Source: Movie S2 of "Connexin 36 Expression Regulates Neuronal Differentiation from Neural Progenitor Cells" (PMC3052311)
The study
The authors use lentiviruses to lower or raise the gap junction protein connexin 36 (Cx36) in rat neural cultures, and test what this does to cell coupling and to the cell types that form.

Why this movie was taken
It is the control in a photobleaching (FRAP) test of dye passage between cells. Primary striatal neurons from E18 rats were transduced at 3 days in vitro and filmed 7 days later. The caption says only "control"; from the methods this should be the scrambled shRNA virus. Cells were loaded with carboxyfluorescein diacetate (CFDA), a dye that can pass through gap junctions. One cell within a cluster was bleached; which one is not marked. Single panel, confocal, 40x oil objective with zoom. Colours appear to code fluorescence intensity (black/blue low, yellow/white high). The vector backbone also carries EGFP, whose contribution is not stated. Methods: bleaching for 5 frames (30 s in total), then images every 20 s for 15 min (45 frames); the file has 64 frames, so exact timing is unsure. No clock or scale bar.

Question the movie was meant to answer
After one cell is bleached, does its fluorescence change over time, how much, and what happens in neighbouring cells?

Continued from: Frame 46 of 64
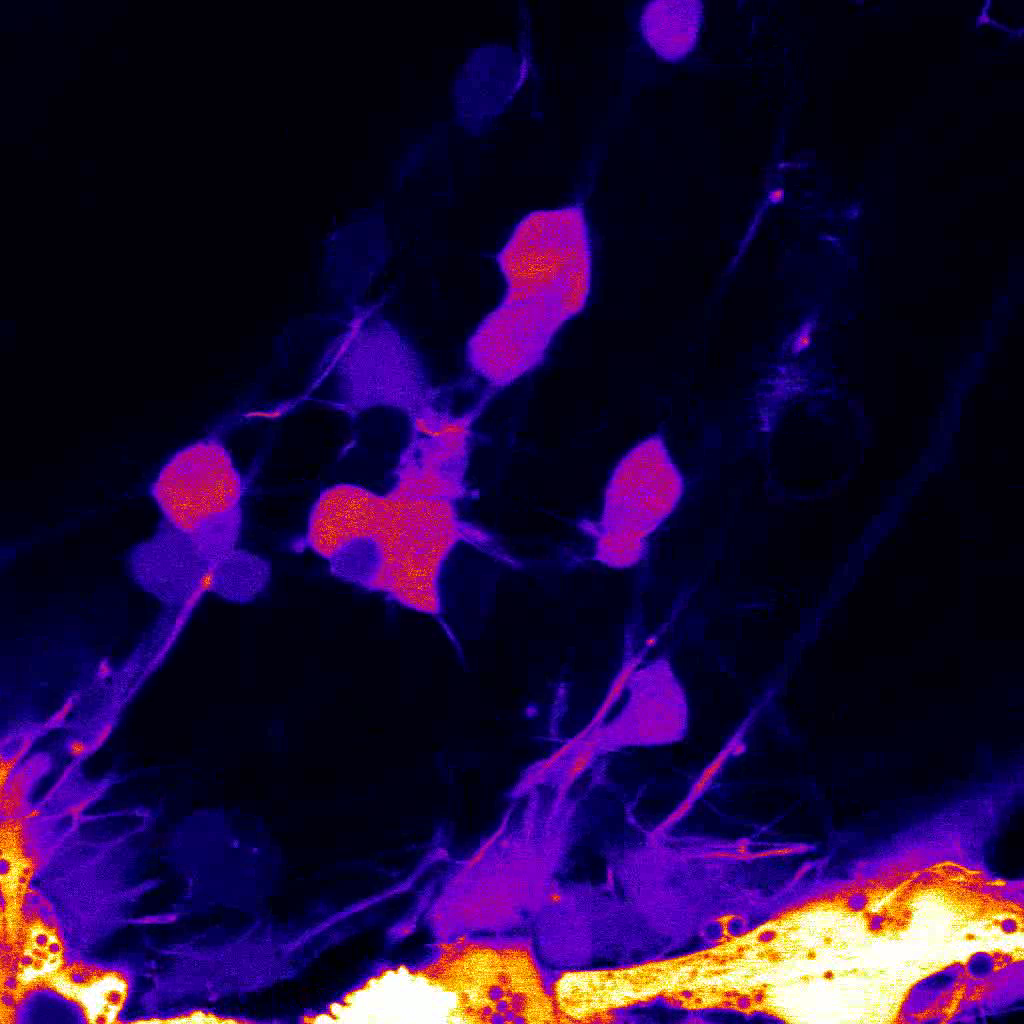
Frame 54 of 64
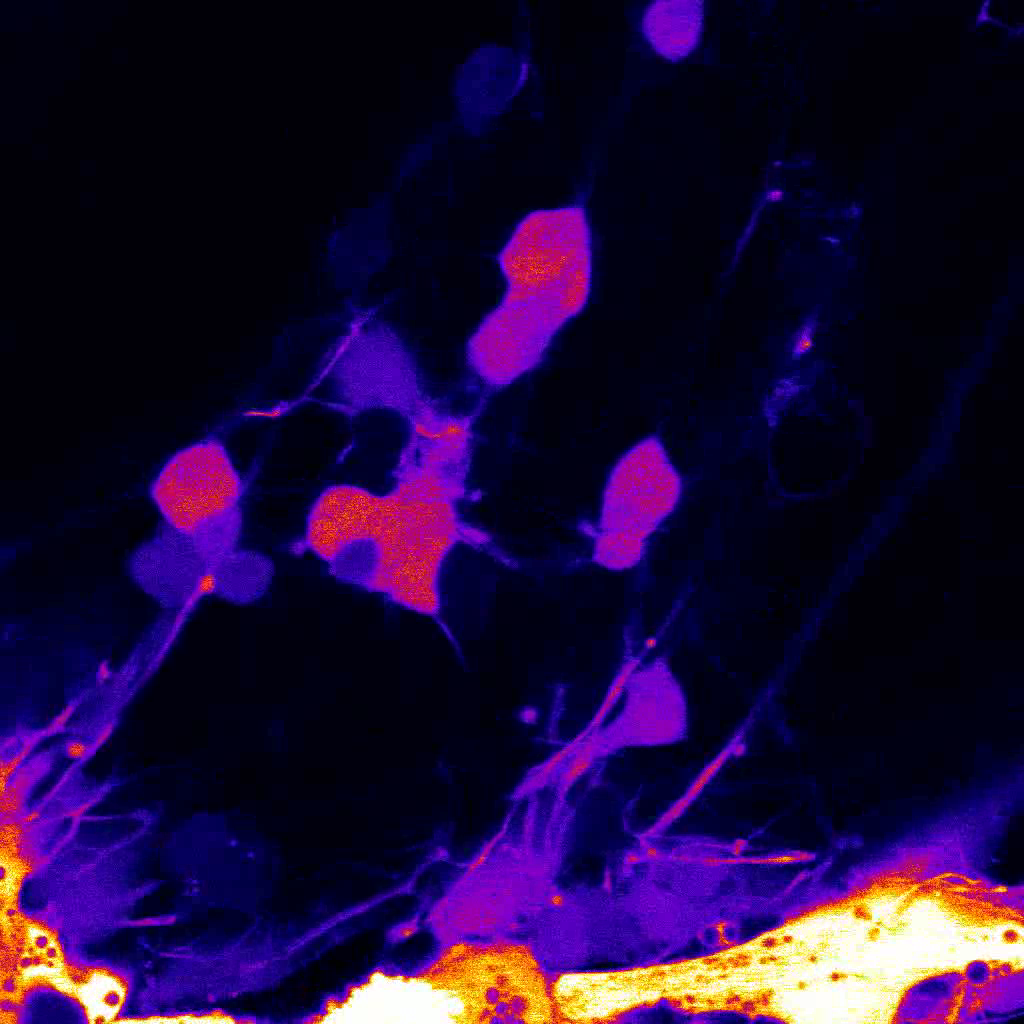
The bleached soma still shows no clear refilling beyond its early trace. Its haze stays faint, and the dye-filled cell against it neither drains nor loses its sharp boundary. If the stated timing applies, about sixteen minutes have passed since bleaching, already longer than the recovery period described, so any net dye delivery has remained very small. Weak coupling or largely closed channels would fit, but so would an absence of junctions at this particular contact, and a single cell cannot represent the whole control group.

Elsewhere, the flat cells below the cluster keep losing their finest cross-links while the thicker process and horizontal bundle persist, consistent with selective retraction or detachment of thin branches, and the dark gap between them widens further. The very bright edge cell gains signal in part of its upper body as a large vacuole there shrinks from view. Its cytoplasm is probably shifting or thickening there, though vacuole movement or a focus change could contribute. Its outermost upper margin stays thin but has nearly stopped dimming.

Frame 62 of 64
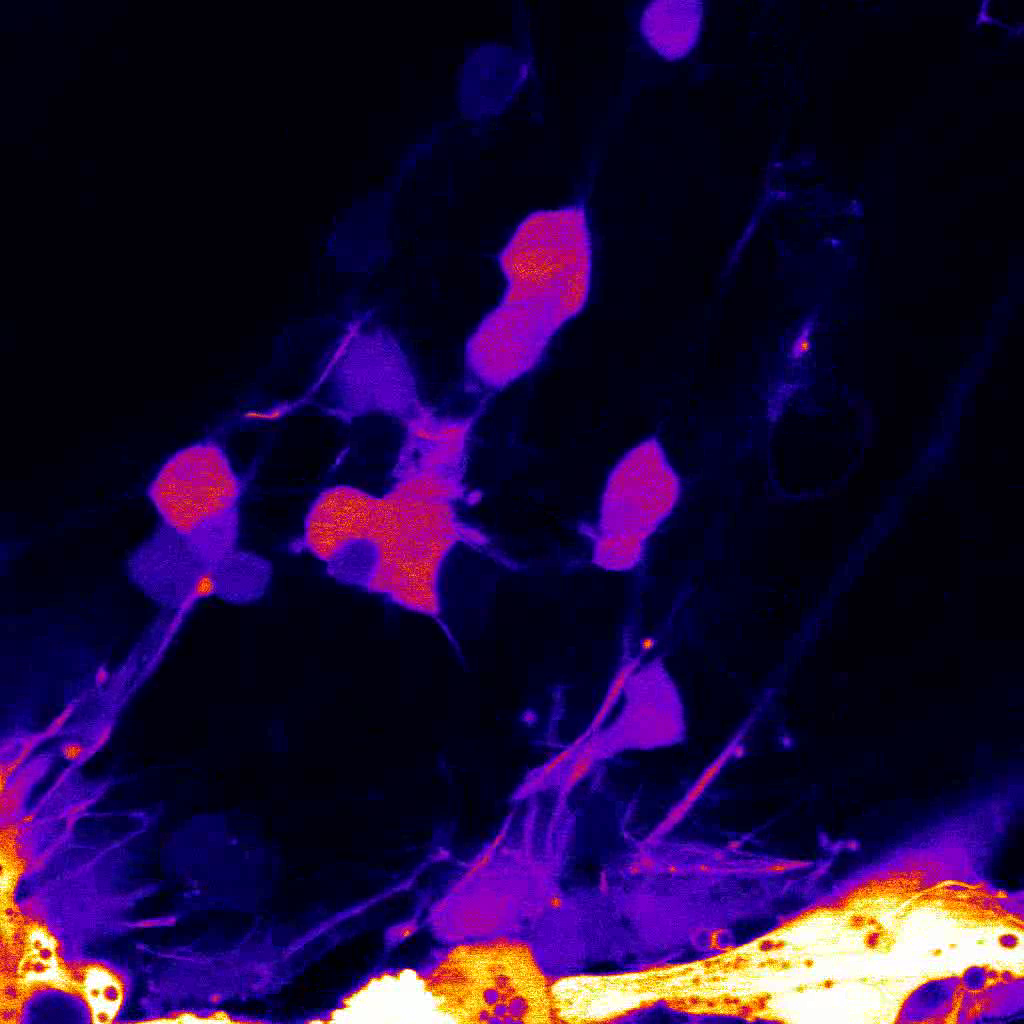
The bleached soma ends this interval almost as empty as before, and the dye-filled cell against it keeps its signal and its sharp boundary. Across the recorded recovery, the soma has regained only about a tenth of its lost signal, nearly all of it in the first few minutes if the stated interval applies, and it has not filled since. The series now runs past the 45 recovery images described, so its exact length is uncertain. The result argues against strong dye coupling here, but it cannot separate absent junctions from closed ones or from channels that pass mainly ions, and it says nothing directly about Cx36 levels.

The flat cells below stay active. A small branched contact beside the bright edge cell becomes distinct again and persists over several frames, now carrying bright spots of its own; it probably re-extended, refilled with cytoplasm or returned to focus. The nearby horizontal bundle dims and breaks into spots along a thinner line, so the beading seen on other processes now runs along its length. Cytoplasm or vesicles may be redistributing along it, although a slight focus shift could contribute; beading alone does not show degeneration. In the edge cell, the vacuoles in the upper body come back into view, so they had probably moved or left focus.

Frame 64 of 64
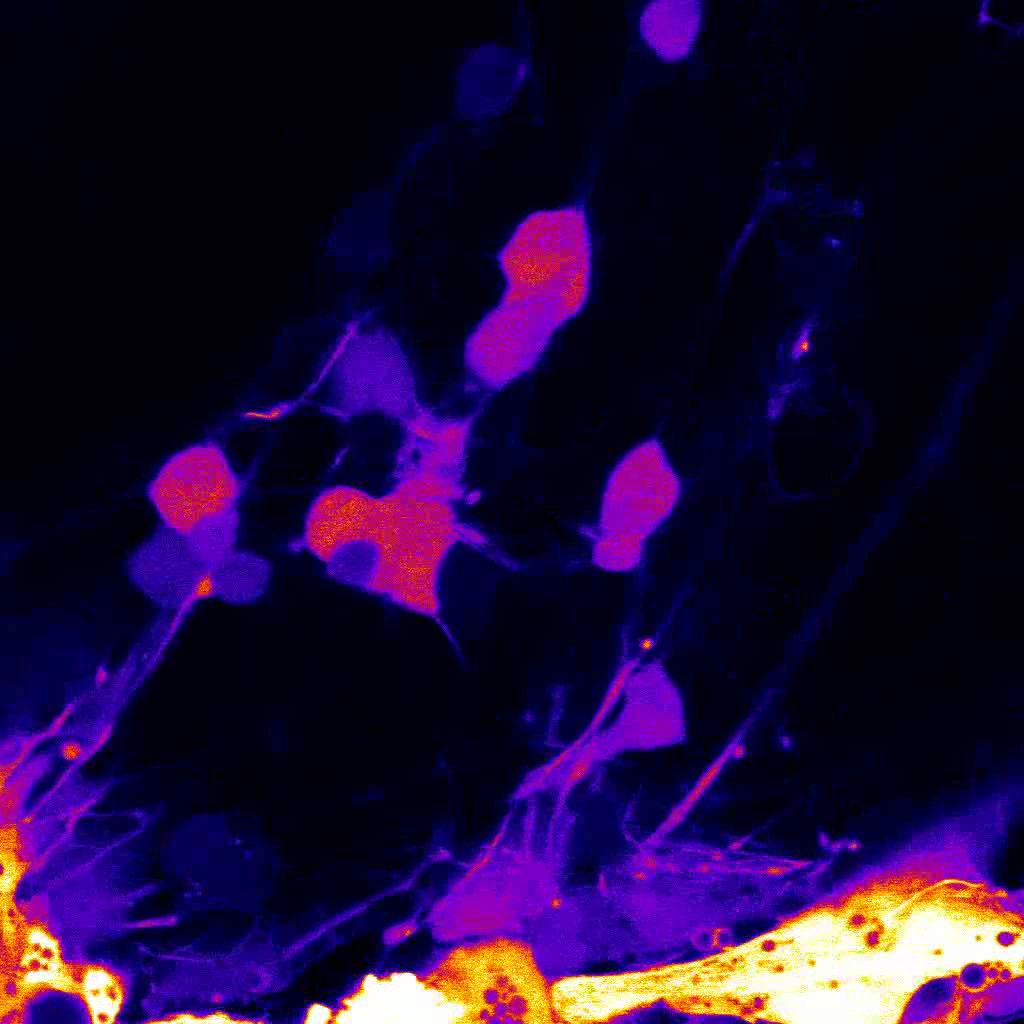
The bleached soma ends the movie nearly empty, still holding only its faint haze, while the dye-filled cell against it stays well loaded. The slight differences in the central cell and the paired somata are no larger than frame-to-frame flicker, so they do not indicate late dye transfer. Net carboxyfluorescein entry into this control cell has therefore stayed very small. Closed or sparse channels, no junctions at this contact, or channels that pass this dye poorly could all explain that. Only intensity measurements over many cells, compared with Cx36 knockdown and overexpression, could show what Cx36 contributes.

The surrounding culture is still active. The blebbing cell at the edge of the field pushes out one large bleb beside its smaller ones, which is already smaller in the last frame, as if it were being drawn back; in other cells, the cortex reassembles under a bleb and pulls it in. The horizontal bundle continues to thin between its bright spots, perhaps as its cytoplasm redistributes, though small focus changes remain possible.

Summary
Striatal cells trap carboxyfluorescein after their esterases cleave CFDA. The dye can then leave a cell mainly through open gap junctions, so a bleached cell should refill only if it is coupled to loaded neighbours. Through frame 5 the cells held steady but unequal signals. By frame 6 the laser had nearly emptied one soma. The touching part of the central cell lost about a quarter of its signal, and cells linked to it by processes lost about a tenth at their near ends, while unlinked cells did not dim. The target regained roughly a tenth of its loss by frame 22 and then stayed flat through frame 64. A slight loss by frame 30 also affected cells not touching the target, so it does not show drainage into it.

Around them, flat cells drew apart, a soma pulled away from its neurite bundle, fine processes faded or beaded, one edge cell thinned along its margin, and another blebbed from the first frame to the last. At 20 s per frame, frames 6–64 span about 19 minutes, longer than the stated 15, so times are uncertain.

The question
The bleached soma lost more than nine tenths of its displayed signal by frame 6. It regained about 7% of the loss by frame 14 and 9–10% by frame 22, then held at 7–10%. These values come from the colour-coded display, so they are approximate. Its touching neighbour lost about a quarter, regained about a quarter of that within a few frames, and then only followed the slow drift of other cells. The movie thus shows a small, early, incomplete recovery.

Coupling is answered only partly. The early plateau beside a full neighbour argues against strong dye transfer, and the trace could come from the target's own unbleached dye. The signal may also be largely EGFP, which cannot cross junctions, or bleaching may have damaged the target and closed its channels. In the study's other movie, labelled as Cx36 knockdown, a very bright bleached cell returned to about a quarter of its displayed starting signal while a touching cell fell by a further third, as dye transfer would predict. Recovery can therefore be seen with this method, and the two single examples do not by themselves show that control cells couple better. One control cell says nothing about Cx36's role.

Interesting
1. The bleach dims the central cell and then the near ends of two somata joined to it by processes, but spares unlinked cells at similar distances. Dye may have mixed along processes through junctions, or some parts may be one cell. Confidence is moderate for the pattern, low for junctions. Bleach the central cell alone, with and without a gap junction blocker, and trace the membranes.

2. The central cell's two lobes matched before bleaching, but the side near the target stays about a tenth dimmer afterwards. They may be two weakly coupled cells, or much of the signal may be immobile. Confidence is moderate that exchange is limited. Label membranes and nuclei, then bleach one lobe with and without a blocker.

3. From about frames 30–46, bright swellings appear on several neurites, and by frames 54–64 one bundle is a string of spots while somata stay loaded. This could be swelling from light stress, or dye gathering in vesicles or mitochondria. Confidence is low to moderate, since focus may drift. Take z-stacks at varied light doses, with organelle and calcium reporters and unbleached controls.

